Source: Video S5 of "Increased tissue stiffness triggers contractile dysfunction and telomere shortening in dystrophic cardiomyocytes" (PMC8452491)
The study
The authors turn human induced pluripotent stem cells, from Duchenne muscular dystrophy (DMD; dystrophin-deficient) and control lines, into cardiomyocytes (hiPSC-CMs). They study calcium handling, force generation and telomeres. For force, single cells are placed on soft hydrogels of 10 kPa (healthy-like) or 35 kPa (fibrosis-like), on micropatterns that give them a length:width ratio of about 7:1.

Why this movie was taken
It is the fluorescent channel of a traction force microscopy recording of a DMD hiPSC-CM; companion videos show brightfield and a computed traction heatmap, and a matching set shows a control cell. Green dots are fluorescent beads embedded in the hydrogel; their displacement reports gel deformation and is used to calculate traction stress. The beads mark the gel, not a structure inside the cell. Single panel, 100 frames, 462 by 252 pixels. Gel stiffness, which DMD line, frame interval and scale are not stated for this file, and no clock or scale bar is visible.

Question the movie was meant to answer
Do the beads in the gel change position over time with a DMD cardiomyocyte on it, and if so where, in what direction and with what timing?

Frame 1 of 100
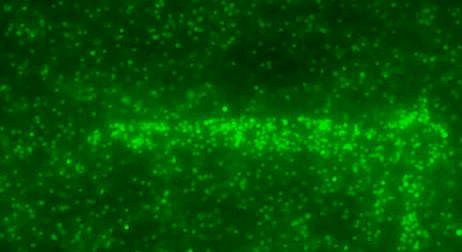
A single dystrophin-deficient cardiomyocyte should be gripping this hydrogel, which acts as its force sensor. In a beating cardiomyocyte, each action potential admits calcium, which triggers further release from the sarcoplasmic reticulum; calcium binds troponin, and myosin shortens the sarcomeres. Adhesions at the membrane pass that force to the matrix, so the elastic gel is pulled inward, mostly along the cell's long axis and hardest near its ends, then recoils as calcium is pumped away. Dystrophin normally links cortical actin to the membrane dystroglycan complex and laminin, so its loss could weaken force transmission, membrane stability or calcium control. The recording asks how far, where and when this cell moves the gel.

The cell itself is unlabelled and cannot be seen here. The companion brightfield shows one spindle-shaped cell, about four times longer than wide, over only part of the elongated band of crowded beads. The densest stretch of the band is longer than the cell and nearer 7:1, so it probably marks the printed pattern, which the cell does not fill; the pattern protein may have gathered beads there, or the gel surface may sit differently in focus. The crowding is therefore not evidence of contraction. Beads in the sparser gel around it, and in the part of the band beyond the cell, should provide a less loaded reference. With no cell-free image for comparison, this frame alone cannot tell whether the cell is resting, already shortened or holding steady tension.

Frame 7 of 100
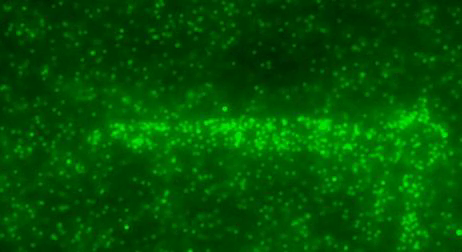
The cell starts a beat. For five frames it leaves the gel at rest, then at frame 6 it begins to shorten, and by frame 7 it has drawn the gel under both of its halves inward along its long axis, toward a point near mid-cell. This fast, simultaneous pull from two sides is what myosin-driven sarcomere shortening should produce once calcium reaches troponin, although the beads report only the load and not the calcium.

The movement is tiny, a few tenths of a percent of the cell's length, so it is easily missed at normal magnification. The half of the cell facing the side branch of the bead band pulls the gel about twice as far as the other half. Beads in the surrounding gel and in the branch itself stay put, so this is local traction and not drift of the field. The five still frames before it give a diastolic baseline, but steady resting tension would remain invisible against it.

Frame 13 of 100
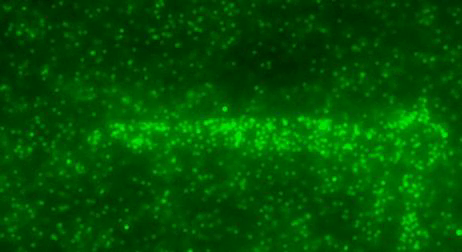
The cell relaxes from its first beat. The gel is at or near its furthest inward position at frame 7, has lost about half of that displacement by frame 9, and returns to its resting position by about frame 13. The pull built up in one or two frames and takes about six to fade, the asymmetry expected when activation is quick and relaxation waits on calcium removal by SERCA and the sodium-calcium exchanger and on cross-bridge detachment.

The recoil is not uniform. Gel under the cell's branch-side end moves back first, while gel just on the branch side of mid-cell is still being drawn inward until frame 9 and is the last to recover. The load therefore shifts from the end toward the middle as the beat fades. Late-relaxing sarcomeres in that region or local differences in adhesion could explain this; the beads cannot tell which. The surrounding gel shows no matching movement.

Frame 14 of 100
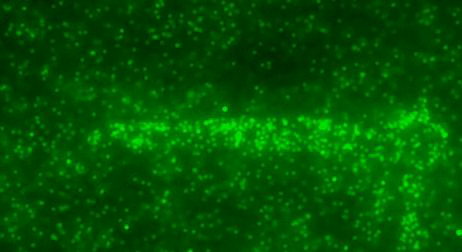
The cell is in diastole and does not change its pull on the gel. From frame 13 to 14, beads under both halves of the cell lie within measurement noise of their positions before the first beat, so the gel has recoiled elastically and the contraction left no lasting deformation that can be resolved.

Troponin is probably largely free of calcium again and few cross-bridges are cycling, but a constant resting tension would look the same, because the resting frames serve as the zero.

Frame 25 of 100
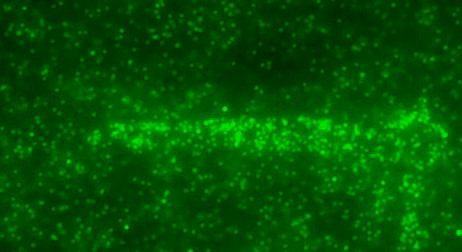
The cell rests, then beats again. The gel stays at its diastolic position to about frame 20; at frame 21 both halves of the cell begin to pull inward, and the displacement peaks at frame 22, with the branch-side half again moving the gel much further than the other. By frame 25 somewhat under half of the displacement remains.

This contraction starts 15 frames after the first one, so the cell is beating spontaneously or following a stimulus; the movie does not show which. The same pattern returns: the branch-side end is pulled first, while gel nearer mid-cell peaks one or two frames later and is still held inward at frame 25. Repetition in the same place and order makes a random fluctuation of the beads very unlikely, and a calcium release confined to one spot would not load both halves together.

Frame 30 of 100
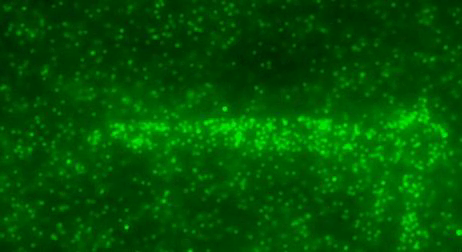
The cell finishes relaxing from its second beat. Between frames 25 and 30 the remaining inward displacement of the gel fades from roughly a third of its peak to close to baseline, with no new contraction. The slow part of the recoil comes mostly from gel just on the branch side of mid-cell, where the pull lingers after both ends have largely let go.

This long tail means part of the cell still carries load for much of the interval between beats. Slow calcium clearance, slow cross-bridge detachment or gel viscosity could each contribute. Viscosity alone would be expected to delay the ends too, so a regional difference within the cell or its adhesions is somewhat more likely.

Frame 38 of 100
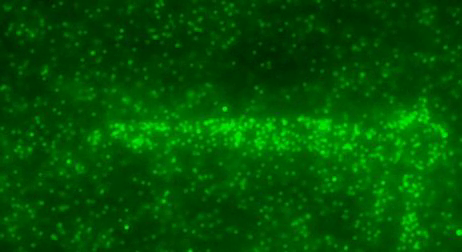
The cell contracts for a third time. The gel is at rest until frame 35, is drawn inward from frame 36, reaches its peak at frame 37 and is still strongly displaced at frame 38. This beat gives the largest sampled displacement so far, although with only one or two frames near each peak part of that difference may be sampling.

The onset again comes 15 frames after the previous one, which points to a regular rhythm. Both halves of the cell pull toward mid-cell, and the branch-side end leads: by frame 38 its displacement has begun to fall while the gel nearer mid-cell is still being drawn further. The slight changes in bead appearance in the band near the end of the interval do have a shared inward direction and belong to this contraction.

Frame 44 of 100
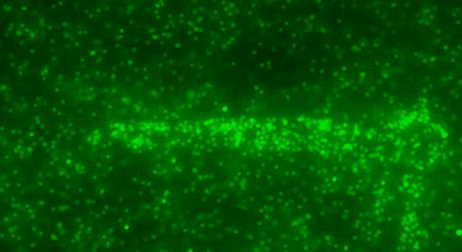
The cell relaxes from its third beat. The gel loses about half of its inward displacement between frames 38 and 39 and most of the rest by frame 41, then creeps the last small amount toward its resting position by frame 44. The half away from the side branch is back by about frame 41, whereas gel just on the branch side of mid-cell is pulled furthest at frame 39 and recovers last.

The same end-to-middle order in three successive beats suggests a stable feature of how this cell is built or anchored. A local calcium release that happened to occur once would not repeat so faithfully.

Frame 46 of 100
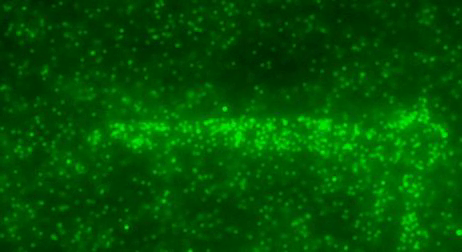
The cell is in diastole. From frame 44 to 46 the last trace of the previous beat's displacement disappears and the gel settles at its resting position, with no new pull from either half.

Troponin is probably mostly free of calcium here, inferred from the relaxed gel because nothing in the movie reports calcium. The gel returns to about the same place as before the earlier beats, so no growing resting tension is resolved.

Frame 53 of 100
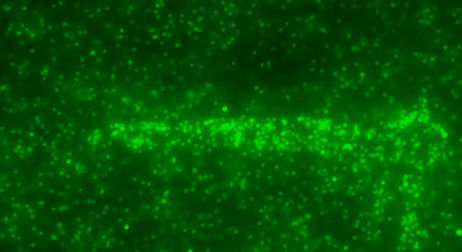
The cell beats for a fourth time. The gel is at rest until frame 49; the pull becomes measurable around frames 50 to 51 and peaks at frame 53, both halves drawing the gel toward mid-cell and the branch-side half again moving it about twice as far. The rise occupies a frame or so more here than in the earlier beats, probably in part because the peak falls between two samples.

The onset keeps the 15-frame spacing, so the rhythm has been steady over four beats. A stable pacemaker current in this immature myocyte or external pacing would both fit. The beat is similar in size to the first, with no sign that the cell is tiring or losing its grip.

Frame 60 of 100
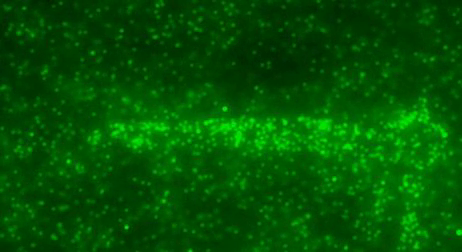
The cell relaxes from its fourth beat. The gel has given back a large part of its displacement by frame 54 and most of it by frame 55, and lies at its resting position by about frame 60. Gel just on the branch side of mid-cell reaches its furthest inward position at frame 54, one frame after the ends, and again recoils last.

The complete return shows that the gel behaves elastically at this resolution and that the extra tension of the beat is released each time. Any constant resting tension beneath it stays hidden.

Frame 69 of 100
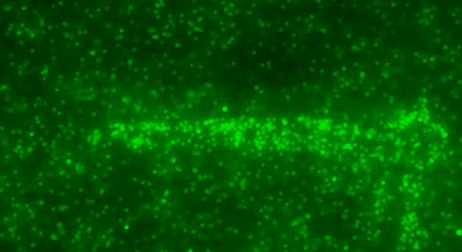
The cell rests to frame 65 and then beats for a fifth time. The pull begins at frame 66, peaks around frames 67 to 68 and is already falling at frame 69. Both halves again draw the gel inward along the long axis, with the branch-side half dominant.

At frame 69 the ends have begun to recoil while gel just on the branch side of mid-cell is at its furthest. The slight softening and sharpening of beads under the cell therefore includes a real, shared inward movement. The spacing between beats remains about 15 frames, so neither rate nor pattern has visibly changed.

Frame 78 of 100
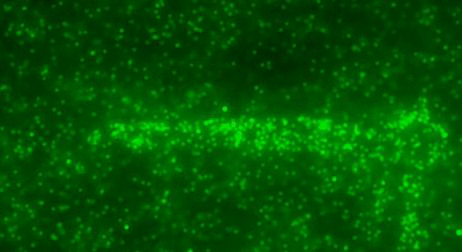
The cell relaxes from its fifth beat and then stays in diastole. The inward displacement falls quickly between frames 69 and 70, trails off to about frame 73 and is at its resting level through frame 78. The slow part again lies mostly just on the branch side of mid-cell.

The surrounding gel does not follow this time course, so the recoil belongs to the cell's own traction. A fast recoil at the ends followed by a slower release nearer the middle has now recurred in every beat, which strengthens the case for a regional difference in relaxation or anchorage.

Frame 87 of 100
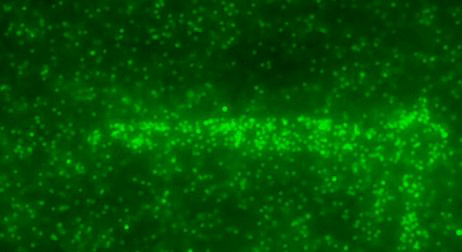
The cell beats for a sixth time. The gel rests until frame 81, is already strongly displaced at frame 82, peaks at frame 83 and has mostly recoiled by frame 87. Bead clusters under the branch-side half shift together toward mid-cell and back, while the other half moves less and in the opposite direction, as expected when one cell shortens between two sets of adhesions.

The contraction keeps the rhythm of about 15 frames and is close in size to earlier ones, so the cell's force output is holding steady. Gel nearer mid-cell again lags, still held inward at frames 84 to 85 when the ends are recovering.

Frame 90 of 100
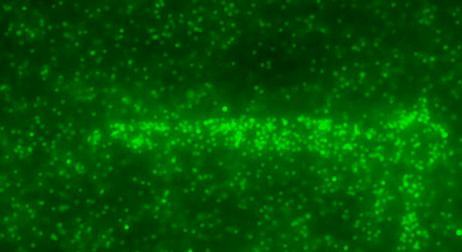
The cell completes relaxation from its sixth beat and enters diastole. From frame 87 to 90 the last small inward displacement, strongest just on the branch side of mid-cell, fades to the resting level, and no new contraction begins.

Substantial recoil is over by frame 88, so these frames show mainly the tail of the beat. They are a rest between contractions and no evidence that the cell is quiescent.

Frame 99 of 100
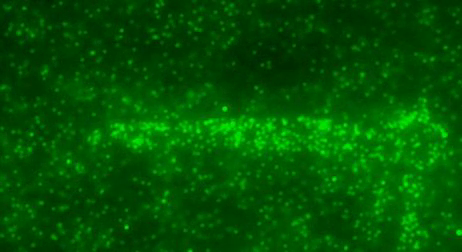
The cell rests, then makes its seventh beat. The gel stays at its diastolic position to about frame 95, the pull rises from frames 96 to 97, peaks at frame 98 and is falling at frame 99. As before, both halves draw the gel toward mid-cell, the branch-side half moves it further, and gel just on the branch side of mid-cell is furthest inward at frame 99, one frame after the ends.

Seven contractions in the recording, with peaks about 15 frames apart, show a regular rhythm and no clear loss of amplitude. The beads report changes in load and cannot show calcium, cross-bridge state or a constant resting tension. Whether dystrophin loss makes these beats weaker or slower cannot be judged from this one cell without the gel stiffness, the frame interval and many control cells.

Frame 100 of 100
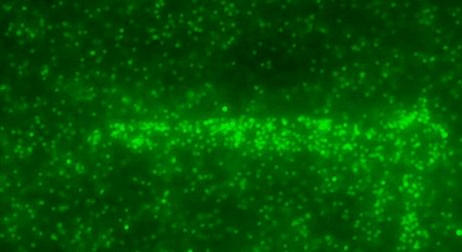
The cell is relaxing as the recording closes. From frame 99 to 100 the gel recoils further, but roughly a third of the beat's displacement remains, mostly just on the branch side of mid-cell, where the pull has let go last after every beat.

The final frame is therefore partway through relaxation and should not be used as a resting reference. The ends have released most of their load, which fits falling calcium and cross-bridge detachment, although neither is reported here.

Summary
A cardiomyocyte's traction begins when calcium binds troponin and lets myosin shorten the sarcomeres. Adhesions pass this force to the elastic gel, which is drawn inward and recoils as calcium is removed. Dystrophin normally adds a link from cortical actin to the membrane and laminin, so its loss might alter force transfer, membrane stability or calcium handling.

Here the cell beats seven times. Its inward pull peaks near frames 7, 22, 37, 53, 68, 83 and 98, a regular rhythm of about 15 frames. Each beat draws the gel under both halves of the cell toward mid-cell along the long axis, by at most about 0.4% of the cell's length, which is why it is hard to see at normal size. The pull builds in one to three frames, half of it is released about two frames after the peak, and the remainder fades over several more. The gel returns to nearly the same resting position each time, so no build-up of tension is resolved. Small displacements are usual: hPSC-derived cardiomyocytes on comparable bead-filled gels moved the beads by 0.2 to 0.35 µm on average (PMC3357596). Beads cannot reveal calcium, cross-bridge state or constant tension, and no real times are available.

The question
Yes, the beads move. Where: under the cell, which the companion brightfield places over only part of the bead-rich band; the surrounding gel, the far end of the band and the side branch show no resolvable movement with the beat. Direction: inward along the cell's long axis from both halves, about twice as far on the side facing the branch. Timing: seven brief contractions about 15 frames apart, with rest in between; the last is still relaxing at frame 100. The separate traction heatmap rises and falls with the same rhythm. The movie cannot show an effect of dystrophin loss. The control cell's movie also shows regular inward beats, but one cell each, with unstated gel stiffness and frame rate, does not support a comparison of force.

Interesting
First, the load migrates within every beat. The branch-side end is pulled first, while gel just on the branch side of mid-cell peaks one or two frames later and recoils last. In the control cell both ends rise and fall almost together. Late-relaxing sarcomeres or uneven anchorage could cause this. The sequence is clear, but its cause is not; simultaneous calcium imaging and labelled sarcomeres and adhesions would separate them.

Second, relaxation has a long tail. This cell takes about eight frames after a peak to return fully, roughly half of its beat interval, whereas the control cell takes about three or four of its 13-frame interval. Slow calcium removal is one candidate, but another study found calcium transients faster in DMD than in control cells (PMC9676373), so slow cross-bridge detachment and gel or adhesion properties deserve equal weight. Confidence that this reflects DMD is low; many cells at a known stiffness and frame rate would test it.

Third, traction is lopsided, with the branch-side half moving the gel about twice as far. The cell does not fill the bead-rich band, and no cell body is visible on the side branch in brightfield, so a pulling neighbour is unlikely. Stronger adhesion or more aligned myofibrils at that end, or locally softer gel, could explain it. Paxillin and alpha-actinin staining would distinguish these.

